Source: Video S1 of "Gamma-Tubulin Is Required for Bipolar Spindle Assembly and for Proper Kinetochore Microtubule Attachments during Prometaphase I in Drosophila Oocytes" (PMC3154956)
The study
The authors examine meiosis I in Drosophila oocytes, whose spindle has no centrosomes, comparing wild type with mutants of γtub37C, the germline γ-tubulin gene, in fixed and living oocytes.

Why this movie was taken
It is the wild-type reference for live imaging of the mutants. It shows one living wild-type oocyte in prometaphase I, from well-fed 2 to 3 day-old females (about stage 13), held in halocarbon oil at 23.5°C. The oocyte was injected with OliGreen, which labels DNA (yellow; may look white where bright or overlapping), and rhodamine-conjugated tubulin, which labels the spindle microtubules (blue). Single panel; each frame is a 2D projection of a confocal Z stack (10 planes, 1 µm apart), with one stack about every 45 s according to the methods. The printed clock runs from 0.00 to 69.45 min. Scale bar 5 µm.

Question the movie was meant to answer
What do the spindle and the chromosomes do over time in a wild-type oocyte, in shape, arrangement and position?

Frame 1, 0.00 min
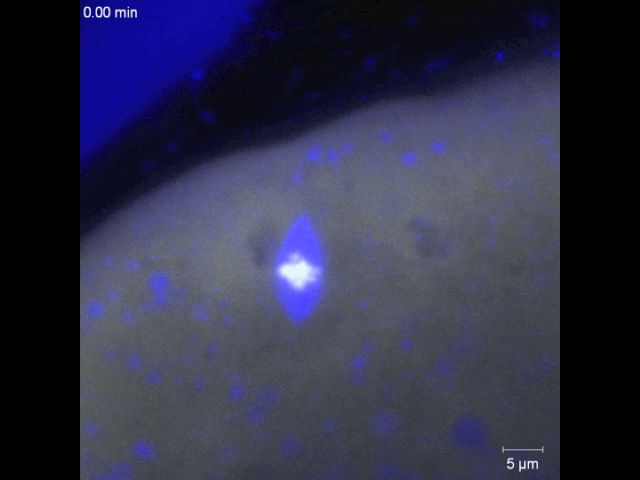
A wild-type Drosophila oocyte is in prometaphase I, building the spindle that will separate homologous chromosomes. The oocyte has no centrosomes. From other work, microtubules gather around the chromosomes after nuclear envelope breakdown, and motors and crosslinkers such as the kinesin-14 Ncd bundle them and focus the poles. The four homolog pairs (X, 2, 3 and the tiny 4) must attach to opposite poles. Chiasmata hold exchange pairs together against the pull, while heterochromatic pairing guides those without crossovers, always including the 4s. γ-Tubulin nucleates microtubules, and the mutants ask whether this centrosome-free spindle needs it to become bipolar and to attach and position chromosomes. This oocyte sets the normal baseline.

Bipolarity is already established: the tubulin forms one compact spindle, about 14 µm long and 6 µm wide, with two tapered poles. The chromosomes sit together at its middle as one irregular mass. A small bump points toward the cortex-side pole, perhaps part of one bivalent, but no chromosome lies apart near a pole. The spindle lies near the oocyte surface, its nearer pole roughly 10 µm from the edge and its axis steeply angled to it in projection. One frame cannot show whether this arrangement is stable or still being worked out.

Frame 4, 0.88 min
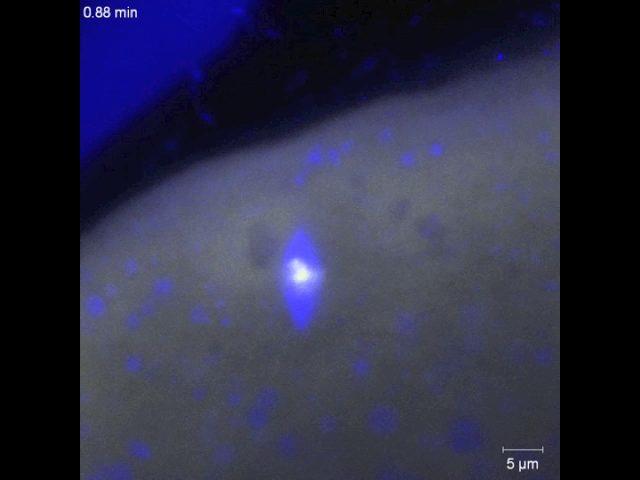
The spindle holds its bipolar form over this first minute, with both poles still tapered and its length within about half a micrometre of 14 µm. That suggests its microtubule array is near a balance of assembly and loss, though one short interval cannot establish this.

The chromosomes remain together in one mid-spindle group, and no homolog has moved out toward a pole. The OliGreen mass looks smaller and softer, covering little more than half its earlier area, and the spindle is about 1 µm narrower. Such a large compaction in under a minute is unlikely; a slight change in depth, tilt or exposure within the 10 µm stack is a better explanation, so I would not call this congression yet.

The spindle outline sits about 1 µm farther from the cortex, while the chromosomes hardly shift and now lie slightly toward the cortex-side pole. Nearby cytoplasmic particles also shift by a fraction of a micrometre, so gentle cytoplasmic motion may contribute. Later frames must show whether either offset persists.

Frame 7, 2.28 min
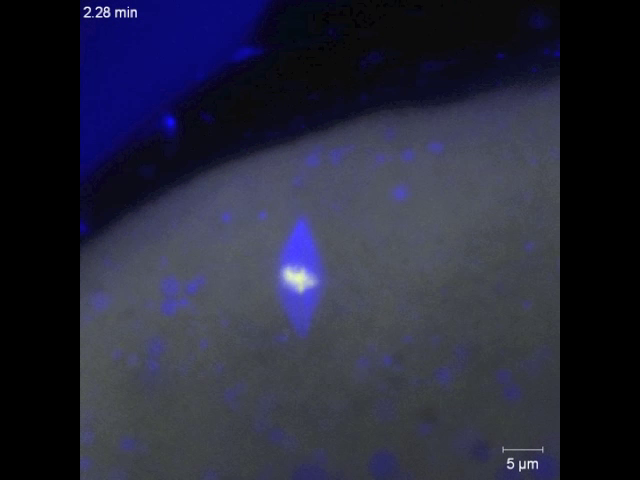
The spindle stays bipolar and now reads about 15 µm long, roughly 1.5 µm more than at 0.88 min but only about 1 µm more than at the start. Real elongation is possible, through net microtubule growth or outward sliding of antiparallel microtubules by motors. However, the whole oocyte outline also shifts inward by 1 to 2 µm at the same moment and a different set of cytoplasmic particles becomes sharp, so a new focal depth could account for much of the gain. Homologs are not separating, so this is not anaphase.

The chromosomes remain in one group at mid-spindle, now resolved as a lobed mass about 4 µm wide, extending across the axis. The lobes are probably parts of the bivalents held together, though individual chromosomes cannot be identified. The group's offset toward the cortex-side pole has gone, so it was transient or a depth effect. The mass stays about as small in area as at 0.88 min; because its size changed with the imaging conditions, I still cannot read that as compaction. The cortex-side pole is again about 10 µm from the oocyte edge, so there is no sustained retreat from the cortex.

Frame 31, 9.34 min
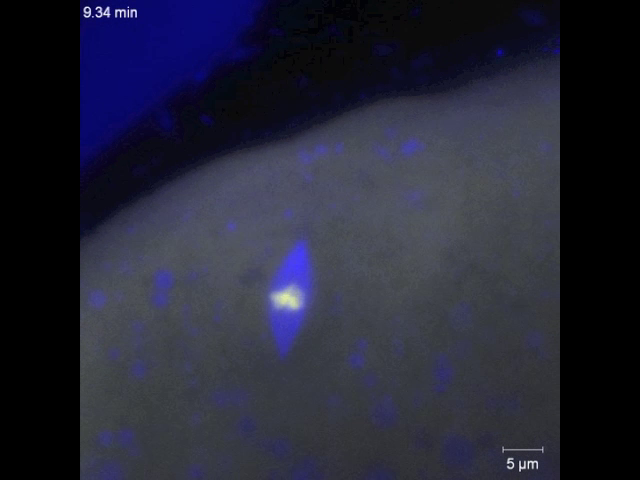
The bipolar spindle begins to move as a unit, travelling inward while it turns. After little net movement until about 4 min, the axis starts to tilt and both poles and the chromosomes edge inward, with most of the travel after 6 min. By 9.34 min the cortex-side pole is almost 3 µm deeper, and the inner pole has swung sideways so that the axis tilts by about 10°. The turn slightly reduces the steep angle to the cortex. In other work the arrested Drosophila spindle often lies parallel to the surface, but this small turn need not be a step toward that.

Stage drift does not explain this: fixed features outside the oocyte stay in place, and the oocyte edge creeps about 1 µm the opposite way. Nearby particles shift by different amounts, several between the spindle and the surface moving toward the cortex. Local cytoplasmic flow, or motors acting on microtubules reaching outside the spindle, could move the spindle; neither is resolved here.

Spindle length stays near 15 µm, so the earlier gain has not continued. The chromosomes change outline slightly but remain one central mass with no homolog separation. Moving the spindle has not disrupted bipolarity or chromosome centring.

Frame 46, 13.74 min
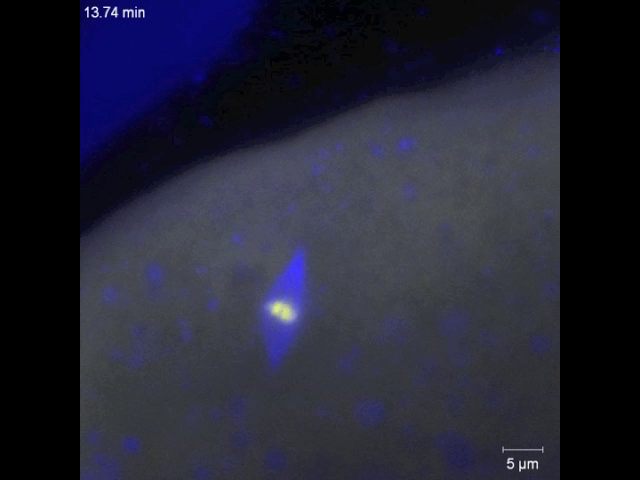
The spindle carries on inward as a unit, and its chromosomes look drawn into a tighter group across the axis. The movement is uneven: until about 11 min the cortex-side pole and chromosomes hardly shift while the inner pole creeps deeper, then everything moves inward together. The chromosomes end roughly 1.5 µm deeper. The oocyte edge hardly moves, and cytoplasmic particles on either side move in different directions, which again argues against stage drift and fits local flow or pulling on the spindle. The axis turns only a few degrees more, too little to show a steady reorientation.

The spindle now reads a little over 15 µm long; slight elongation is possible, but so is less tilt.

From about 12 min, the ragged OliGreen mass becomes smoother and about a fifth smaller, with two adjoining lobes lying mostly across the axis. Balanced pulling on bivalents that are attaching to opposite poles could gather them this way. However, the DNA is no brighter as it shrinks and its total signal falls, so part of the mass may simply have slipped out of the imaged depth. The two lobes are side by side, not pole to pole, so homologs are not separating.

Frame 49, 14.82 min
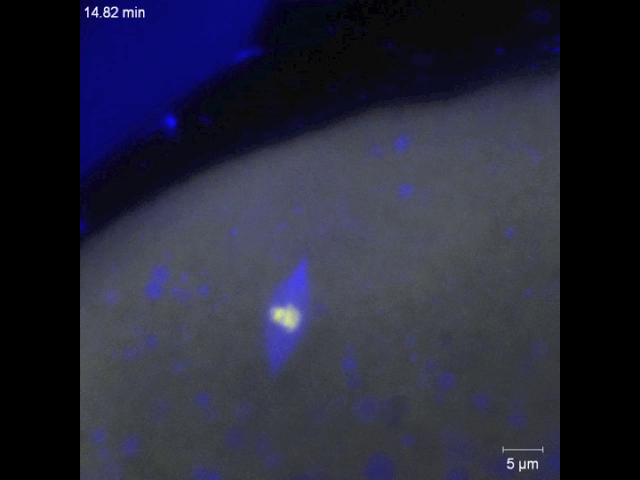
The spindle stays bipolar with its chromosomes centred, but this interval gives no firm evidence of further inward travel. The chromosomes and cortex-side pole shift about 1 and 1.5 µm deeper while the inner pole barely moves. This time the oocyte edge also shifts inward, by about 1 µm over much of its length and more on one flank, and a different set of cytoplasmic particles comes into view. A change in imaging depth or slight movement of the whole oocyte is therefore the likeliest cause, and could also explain the spindle reading about 1 µm shorter, at roughly 15 µm.

The chromosomes remain one group, but the smooth two-lobed mass is again uneven and notched, with more bulk along the axis. The tighter gathering I described at 13.74 min was therefore not a lasting plate. The bivalents may be shifting as their attachments are adjusted, or simply seen from a new angle; no homolog has left for a pole.

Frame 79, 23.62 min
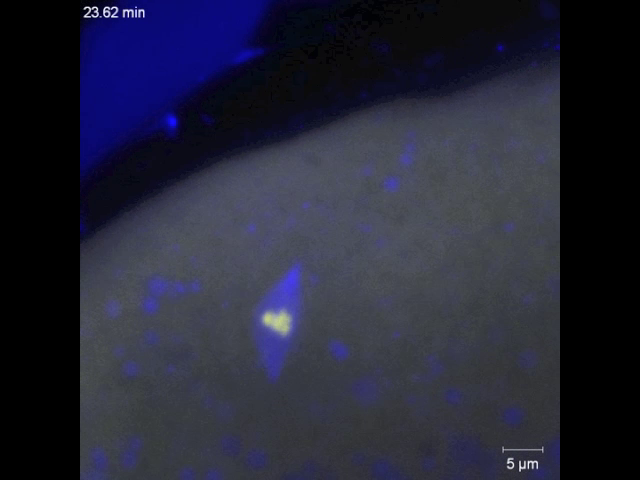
The spindle settles into a steady state, keeping its form and holding the chromosomes at its middle for nearly nine minutes. Both poles stay tapered, the length remains close to 15 µm and the width changes little, so tubulin gain and loss, and the motor forces along the spindle, are probably near balance.

The spindle still shifts in place. Until about 20 min it drifts sideways and very slightly toward the cortex, then moves about 1 µm inward, mostly after 22 min. Some nearby particles move inward with it while others do not, and the oocyte edge does not follow, so local cytoplasmic flow is a plausible cause. The axis swings back about 5° by 20 min, away from parallel to the surface, then recovers most of that by 23.62 min, so the spindle is beginning to rock rather than continuing its earlier turn.

The chromosomes keep much the same outline, with a smaller lobe beside a bulkier, notched one. This persistence suggests the bivalents are not rearranging extensively, and no homolog separates toward a pole.

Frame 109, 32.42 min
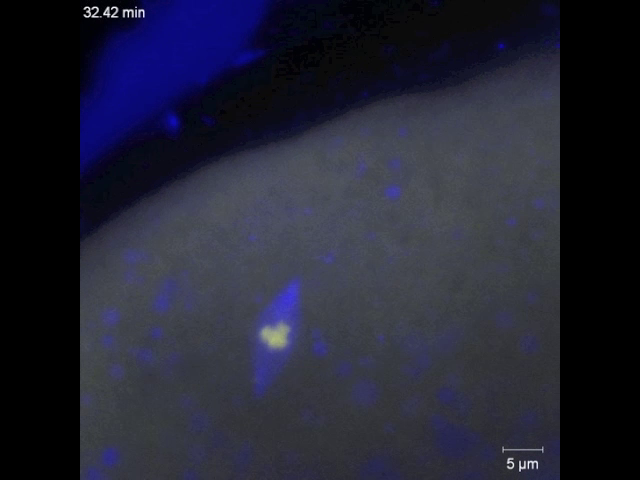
The spindle drifts deeper again and turns on its axis, while staying bipolar and keeping its chromosomes centred. The cortex-side pole and chromosomes move inward fairly gradually, by about 2 and 1.7 µm, and the oocyte edge hardly moves. Several particles between the spindle and the cortex travel about 1 µm the same way, which strengthens the case for local cytoplasmic flow carrying the spindle. The spindle moves somewhat farther than they do, so extra pulling remains possible.

The axis turns a net 5° or so toward parallel with the surface, mostly after 29 min, as the inner pole and then the cortex-side pole swing sideways. That takes it a few degrees beyond any earlier angle, so a slow reorientation is now as plausible as rocking.

Length reads 15 to 16 µm, up to 1 µm more than at 23.62 min. Slight elongation, or less tilt in depth, could give this. The chromosome mass gradually changes outline, with a lobe on the cortex-facing side becoming more distinct. Bivalents may be shifting slightly, or the turn may show them from another angle; no homolog leaves the group.

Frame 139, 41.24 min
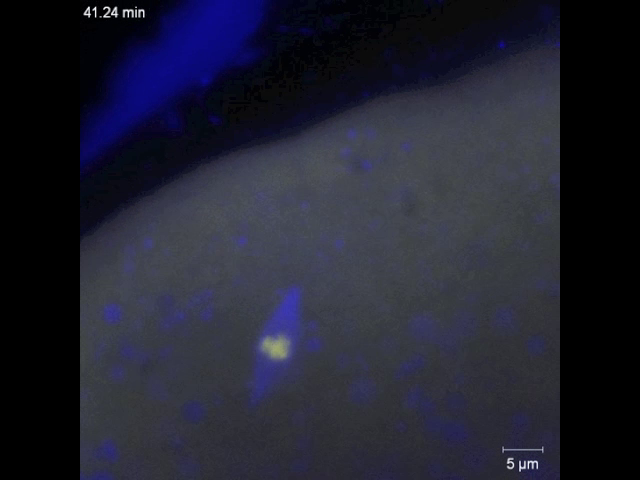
The spindle keeps its bipolar form and makes another small, uneven move inward. The chromosomes go about 1 µm deeper by 35 min, then creep further until about 39 min and slip slightly back, for a net 1.4 µm. The axis turns about 6° toward parallel with the surface by 36 min, then loses nearly all of it by 38 min. The sustained reorientation that seemed possible at 32.42 min has therefore not continued, and rocking is the better description.

The oocyte edge stays put, but particles no longer follow the spindle together: one beyond its cortex-side pole moves toward the cortex, while another beside the chromosomes barely shifts. This weakens my case for simple bulk flow carrying the spindle. Uneven local flow or motor pulling is possible, but neither is resolved.

Length remains near 16 µm with the chromosomes centred, so forces along the spindle still look balanced. The inner half and DNA look fainter, probably from depth or bleaching. The chromosome lobes look less distinct, but no homolog leaves the group.

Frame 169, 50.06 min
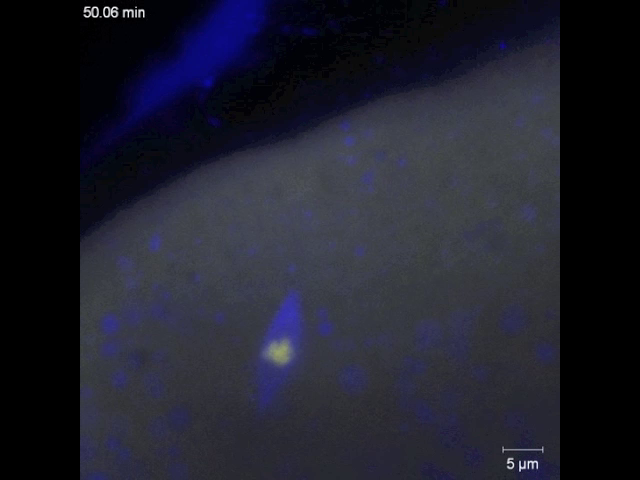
The spindle holds its bipolar form and rocks back by about 4°, away from parallel with the surface. Most of the swing comes between 43 and 45 min, as the cortex-side pole moves one way and the inner pole the other; the axis then wobbles by 2° to 3° before settling. It has now swung well back from its largest tilt near 36 min, which supports rocking over orderly reorientation.

The chromosomes barely move until 46.5 min, then go about 0.7 µm deeper, while the oocyte edge stays put. Some particles between the cortex and the spindle also move inward, but two flanking its chromosomes and inner half move more than 1 µm toward the cortex. Such opposed motion could come from local circulating or shearing flow, which could also turn the spindle; motor pulling is not excluded.

Length is about 16 µm, so forces along the axis remain close to balance. The chromosome lobe facing the cortex-side pole softens until about 48 min, then stands out again by 50 min. There is no lasting compaction and no homolog leaves the central group: bivalents are probably held under balanced tension, though attachments are unlabelled.

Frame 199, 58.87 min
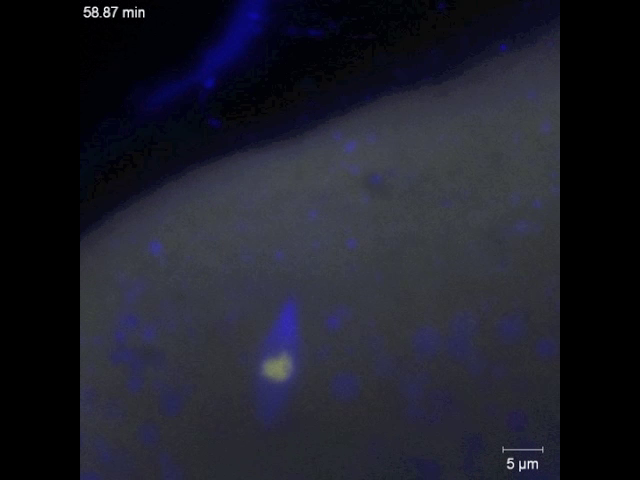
The spindle sinks deeper again while keeping its bipolar form, and the chromosome mass puts out a small point toward the cortex-side pole. The chromosomes are nearly still until about 52.7 min, drop roughly 1 µm by 54.5 min, pause, then drop almost 1 µm more after 57 min. The axis turns another 4° to 5° away from parallel with the surface, as the cortex-side pole swings sideways between 54.5 and 57 min and the inner pole swings less the other way.

The oocyte edge stays put. Particles just beyond the cortex-side pole and beside that half move about 1 to 2 µm toward the cortex, whereas one flanking the inner half moves inward. The spindle is therefore not simply carried by uniform flow; shearing flow or intermittent motor pulling could produce these steps.

The chromosomes lie slightly nearer the inner pole, but that pole is too faint to establish lost centring. As the other lobes blur into a rounder mass, one on the cortex-facing side narrows and reaches about 0.3 µm farther poleward by 53 min, then persists. It may be one arm or a small bivalent pulled toward that pole, or a turned view of the same mass. It stays joined to the group, so no homolog has separated.

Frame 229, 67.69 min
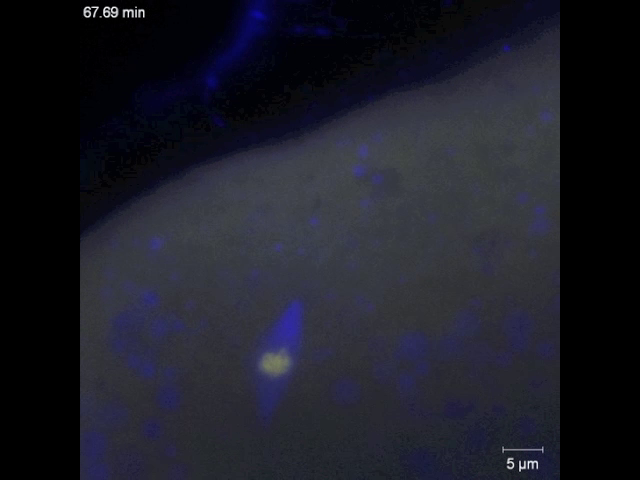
The spindle's sinking halts and it stays bipolar, rocking in place. The chromosomes drift only about half a micrometre toward the cortex, so the inward steps of the last interval do not continue. They sit close to mid-spindle until about 65 min and then again slightly nearer the inner pole, never by much more than half a micrometre. With the inner pole so faint, this is not evidence of lost centring. Spindle length reads about 16 µm, up to 1 µm less than earlier in the interval.

The axis turns about 6° toward parallel with the surface, mostly from about 61.5 to 67 min, as the cortex-side pole swings sideways and the inner pole moves the other way. This cancels the previous turn. Nearby particles move mostly about 1 µm or less, in opposing directions, so weak shearing flow remains plausible; motor pulling is not excluded.

The point on the OliGreen mass toward the cortex-side pole persists, longest near 64 to 65 min, and has shortened slightly by 67.69 min. It has neither run poleward nor detached, as an arm or small bivalent still held to its partner would behave. After 67 min, the oocyte has kept one bipolar spindle and one central chromosome group, although the spindle's nearer pole now lies roughly twice as far from the cortex as at the start. Balanced tension on the bivalents probably maintains this, without anaphase onset.

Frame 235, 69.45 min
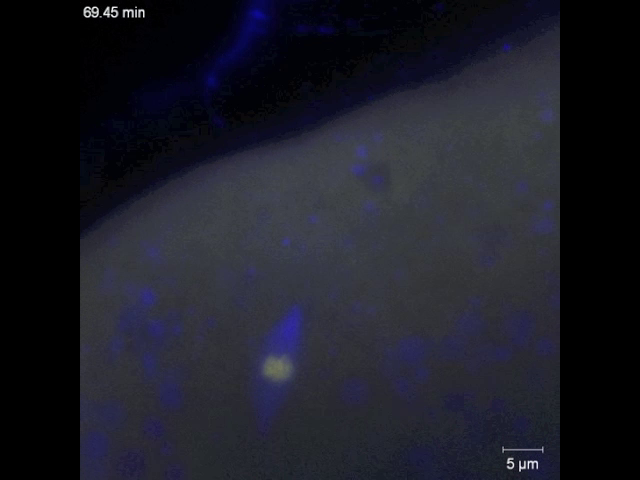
The spindle ends the movie still bipolar, slipping about 0.6 µm deeper, mostly by 68.56 min. This cancels the slight drift back toward the cortex, so its sinking had paused rather than stopped. Its axis does not turn measurably. The oocyte edge stays nearly still and nearby particles move up to about 1 µm in different directions, as weak uneven flow would cause, though motor pulling remains possible.

The chromosomes stay centred. Their bump toward the cortex-side pole softens, leaving a rounder mass, probably through a small shift of the bivalents or a change in view rather than lasting compaction. Length is about 16 µm, within the earlier scatter.

Over 69 min, this wild-type oocyte maintains one bipolar spindle and one central chromosome group, with no homolog separation, even as the spindle rocks and moves inward. Balanced microtubule forces and tension on the bivalents probably sustain this. It is the baseline for the γtub37C mutants; the movie cannot itself show γ-tubulin's contribution.

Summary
The oocyte builds its meiosis I spindle without centrosomes. In other work, microtubules gather around the chromosomes and motors bundle them into poles. Here the bipolar spindle is already made at 0.00 min, with two tapered poles, a length of about 14 µm and the chromosomes at its middle. It reads about 15 µm from 2.28 to 24 min and about 16 µm by 41 min, peaks near 16.5 µm around 60 min and ends near 16 µm. Microtubule assembly, loss and sliding forces are probably close to balance, with slight elongation or less tilt in depth behind the gain.

The spindle moves inward from about 4 min, unevenly and as a unit. Its chromosomes travel roughly 7 µm by 23.62 min and 12 to 13 µm by 69.45 min; about 5 and 10 µm of that is directly away from the cortex. Fixed features outside the oocyte stay put, so this is not stage drift. The axis turns toward parallel with the surface, by about 10° at 9.34 min and 25° near 36 min, then falls back and rocks between about 10° and 20°. Nearby particles move in mixed directions, which suits uneven cytoplasmic flow but does not exclude motor pulling.

The bivalents stay in one central group whose lobes change outline. From about 53 to 67 min a small point on the mass faces the cortex-side pole, then softens. No homolog separates, so anaphase does not begin.

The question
In this wild-type oocyte, the spindle stays bipolar and tapered, and the chromosomes stay in one central group from 0.00 to 69.45 min. The movie answers this clearly for shape and overall arrangement: 0.00, 23.62, 50.06 and 69.45 min all show it. It also clearly shows changing position in projection, with inward movement, turning and rocking; 0.00, 9.34, about 36 and 69.45 min show this best.

It answers only partly how individual chromosomes behave. Bivalents are not resolved, kinetochores are unlabelled, and OliGreen fades. Spindle assembly came earlier. Apparent steps at 2.28 and 14.82 min probably include a change in focus. One oocyte cannot show the normal range, and γ-tubulin's role needs the mutants.

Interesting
1. The spindle ends about 10 µm farther from the cortex, moving faster in the first 24 min than later. Flow, motor pulling or a response to injection could cause this. I am confident of the projected movement and unsure of the cause. Tracking spindle and particles in full 3D, in uninjected oocytes expressing fluorescent tubulin and after dynein or actin inhibition, would test it.

2. The spindle turns and rocks without losing bipolarity or chromosome centring, and reads about 1 to 1.5 µm longer by 60 min than in its first 25 min. Its internal force balance may be largely independent of its anchoring. In other work the spindle shortens after late chromosome congression [PMC2615114], and no such net contraction appears here. I am moderately sure of the rocking and less sure of the lengthening, because tilt in depth can mimic both. 3D pole tracking would test it.

3. No chromosome leaves the mass, but a small point reaches poleward late in the movie. In other work, chromosomes without crossovers can move out and return during mid-prometaphase, tethered by heterochromatic threads, while in many oocytes the chromosomes stay in a single mass beforehand and rejoin it before metaphase arrest [PMC2615114]. The point could be a 4th chromosome, an arm, or a turned view, and the oocyte could be before or after the moving-out stage. I am unsure. Labelling the 4s and kinetochores in oocytes imaged from nuclear envelope breakdown would distinguish these.

